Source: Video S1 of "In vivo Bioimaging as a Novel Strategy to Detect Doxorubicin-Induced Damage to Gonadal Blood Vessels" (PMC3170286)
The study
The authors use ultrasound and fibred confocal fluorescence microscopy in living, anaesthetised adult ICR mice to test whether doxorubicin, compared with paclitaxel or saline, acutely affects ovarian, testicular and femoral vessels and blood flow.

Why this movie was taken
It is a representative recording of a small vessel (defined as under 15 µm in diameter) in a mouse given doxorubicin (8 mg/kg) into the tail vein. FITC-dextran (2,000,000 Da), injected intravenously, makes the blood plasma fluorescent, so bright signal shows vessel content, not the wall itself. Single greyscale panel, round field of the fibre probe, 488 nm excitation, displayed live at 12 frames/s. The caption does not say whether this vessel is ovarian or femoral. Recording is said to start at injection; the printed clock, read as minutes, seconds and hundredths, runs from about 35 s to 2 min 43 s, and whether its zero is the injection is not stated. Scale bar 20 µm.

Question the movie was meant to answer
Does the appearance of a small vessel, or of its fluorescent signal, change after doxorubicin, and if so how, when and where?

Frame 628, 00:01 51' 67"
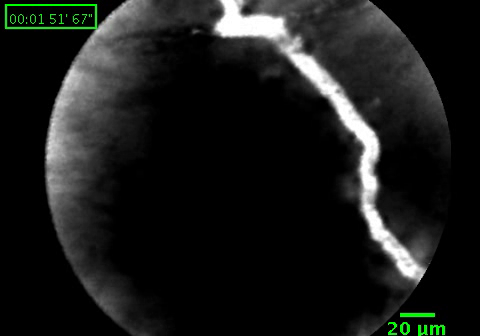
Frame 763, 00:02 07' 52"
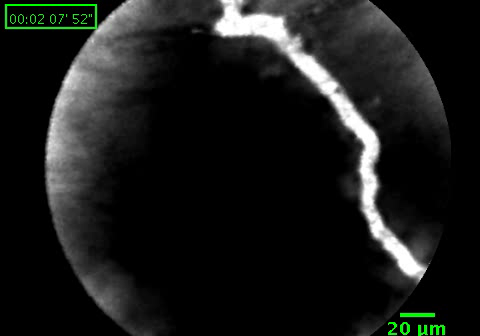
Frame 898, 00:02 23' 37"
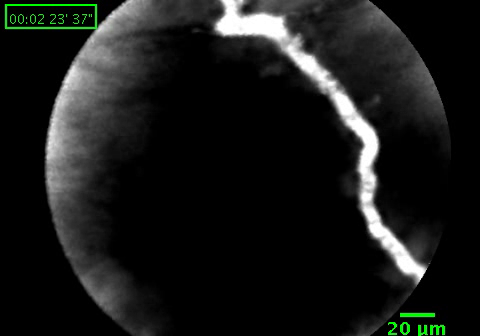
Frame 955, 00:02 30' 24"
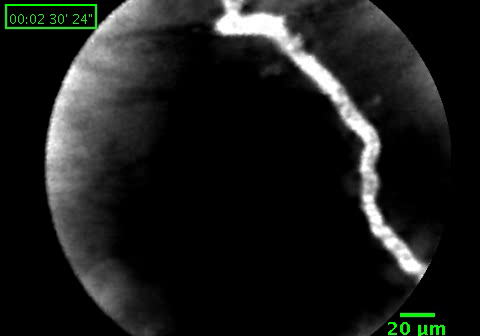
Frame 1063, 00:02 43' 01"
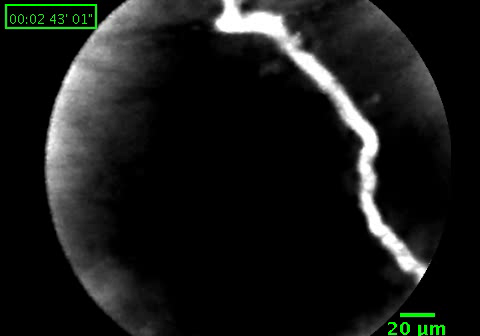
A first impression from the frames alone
Unlabelled indentations line one margin of the lumen and creep along it at about 2 µm/s. Seen: from about 129 s dark indentations persist along one margin and advance toward the wide segment, taking up to about 1 µm of lumen. The opposite margin lacks the pattern, and so does this margin before about 122 s. Known: free red cells move far faster, leukocytes roll at several µm/s, and crawling leukocytes are slower than this. Inference: a train of slowly rolling leukocytes, platelet clusters, or a near-stalled wall layer of red cells. A one-sided, travelling change fits mural-cell constriction poorly. It is the clearest late change in lumen appearance, about 85 s after the plasma pulse. The dextran itself could contribute, because high-molecular-weight dextrans can promote red-cell aggregation.

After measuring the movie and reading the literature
Slow dark bodies creep along one vessel wall
In one small mouse vessel filled with fluorescent plasma, three unlabelled dark bodies crept one after another along the same wall at about 1 to 2.5 µm per second late in the recording, most likely blood cells or small clumps rolling on the wall, and nothing here shows that the drug caused it.

What cannot be tested comes first. There is no cell label, no saline movie, and bulk flow direction could not be read. So cause and cell identity stay open, and everything below rests on one vessel in one mouse.

The moving dark features are real. After motion correction and straightening, three bodies travel along the lower-left margin toward the wide segment: frames 749-883, 875-925 and from about 930. An unguided detector at 25 counts found five lasting lower-left components, all late: four moving toward the wide segment at 0.9-2.4 µm/s and one nearly still. It found none late on the opposite margin. A notch on that margin stayed fixed in the same frames, so drift does not explain the travel. Artificial tracks of 40 counts added to early frames or to the other wall are recovered.

Several measurements narrow the claim. At a threshold of 15 counts the early lower-left margin also yields components, most of them still or going the other way. At 20 counts there is one early component moving the same way and two late ones on the opposite margin drifting away. Artificial dips of 20 counts were partly missed. Speed differs about twofold between methods. The lumen edge is not indented by 1 µm on one side: edge loss is below 0.5 µm there and similar or larger opposite. I had read two sudden losses; only that at frames 925-927 survives, and the other margin brightened too. The margin was not silent earlier, and a third body follows frame 926.

The best reading is leukocytes rolling slowly, about 50%. Reported slow rolling after LPS is 4.6-7.3 µm/s, faster than here, and the bodies dim only part of the lumen. Platelet micro-aggregates or a near-stalled red-cell layer remain possible.

The source passages I read do not describe this. Figure 3B shows the same vessel for early haze only, and Figures S1 and S2 are ultrasound graphs. Figure 3 also indicates that the two video captions are swapped. The group's 2013 paper mentions unstable platelet micro-aggregates seen by intravital imaging, without tracks or in vivo label in the parts I read. Video S2 shows no counterpart but is a weak test.

What is new is a measurement of three creeping bodies in one recording: a familiar kind of event, worth a labelled repeat with saline and dextran-only controls.

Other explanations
1. Platelet micro-aggregates, about 25%. For: partial lumen depth, variable length; the same group later proposed unstable wall micro-aggregates. Against: aggregates usually stay anchored or break off, rather than travel about 20 µm (general knowledge). Untested: no platelet label.
2. Red cells in a near-stalled wall layer, aggregates, or a slow side-branch stream, about 18%. For: one margin, 2 MDa dextran, nearly still component at 40-43 µm. Against: discrete moving bodies; lag correlation 0.35-0.61 on the lower-left against about 0 on the upper-right. Not excluded.
3. Motion, focus, splice or saturation artefact, about 5%. Against: notch moves 0.1 µm/s or less, drift about 0.06 µm/s, clock continuous, added tracks recovered. For: overlap with fixed bands, and both margins brighten at 925-927, when tissue background also rises.
4. Travelling wall constriction, about 2%. Against: dimming is inside the lumen and edge loss is not one-sided.

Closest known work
Nearest opened: PMC3779248, same group. Same: acute doxorubicin in mice; its discussion states that intravital imaging showed unstable platelet micro-aggregates on the wall; platelet adhesion to treated endothelial cells rose 5.7-fold in vitro. Differs: in the parts I read, no tracks, speeds, one-sided travel or in vivo platelet label.
PMC3919751 (passages opened): slow leukocyte rolling, 4.6-7.3 µm/s with LPS and 28-61 µm/s without. Differs: fluoxetine, no doxorubicin, faster.
PMC2740820, PMC4605724, PMC6828708 (listings only): leukocyte margination after expansions, Dextran 500 effects on venular flow, neutrophils and venular platelet aggregation; leads only.
What is left as new: only the measured creep of three unlabelled bodies along one wall in this one recording.

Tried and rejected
- One-sided constriction: edge loss not one-sided.
- Drift or splice: fixed notch, small drift, continuous clock.
- Late onset as a brightness effect: 40-count added dips are recovered early; 20-count dips only partly.
- My own earlier claim of a sudden loss at 897-901: withdrawn, step 0.5 counts.
- My own count of four tracks: reduced to three bodies.
- Flow speed and direction from lagged correlation and plasma-front timing: no usable answer.
- S2 as replicate: too thin and too coarsely sampled.
- A check failed (rerun as 6); end of a check crashed (rerun in 18); a check's printed scores were NaN (replaced by 30).

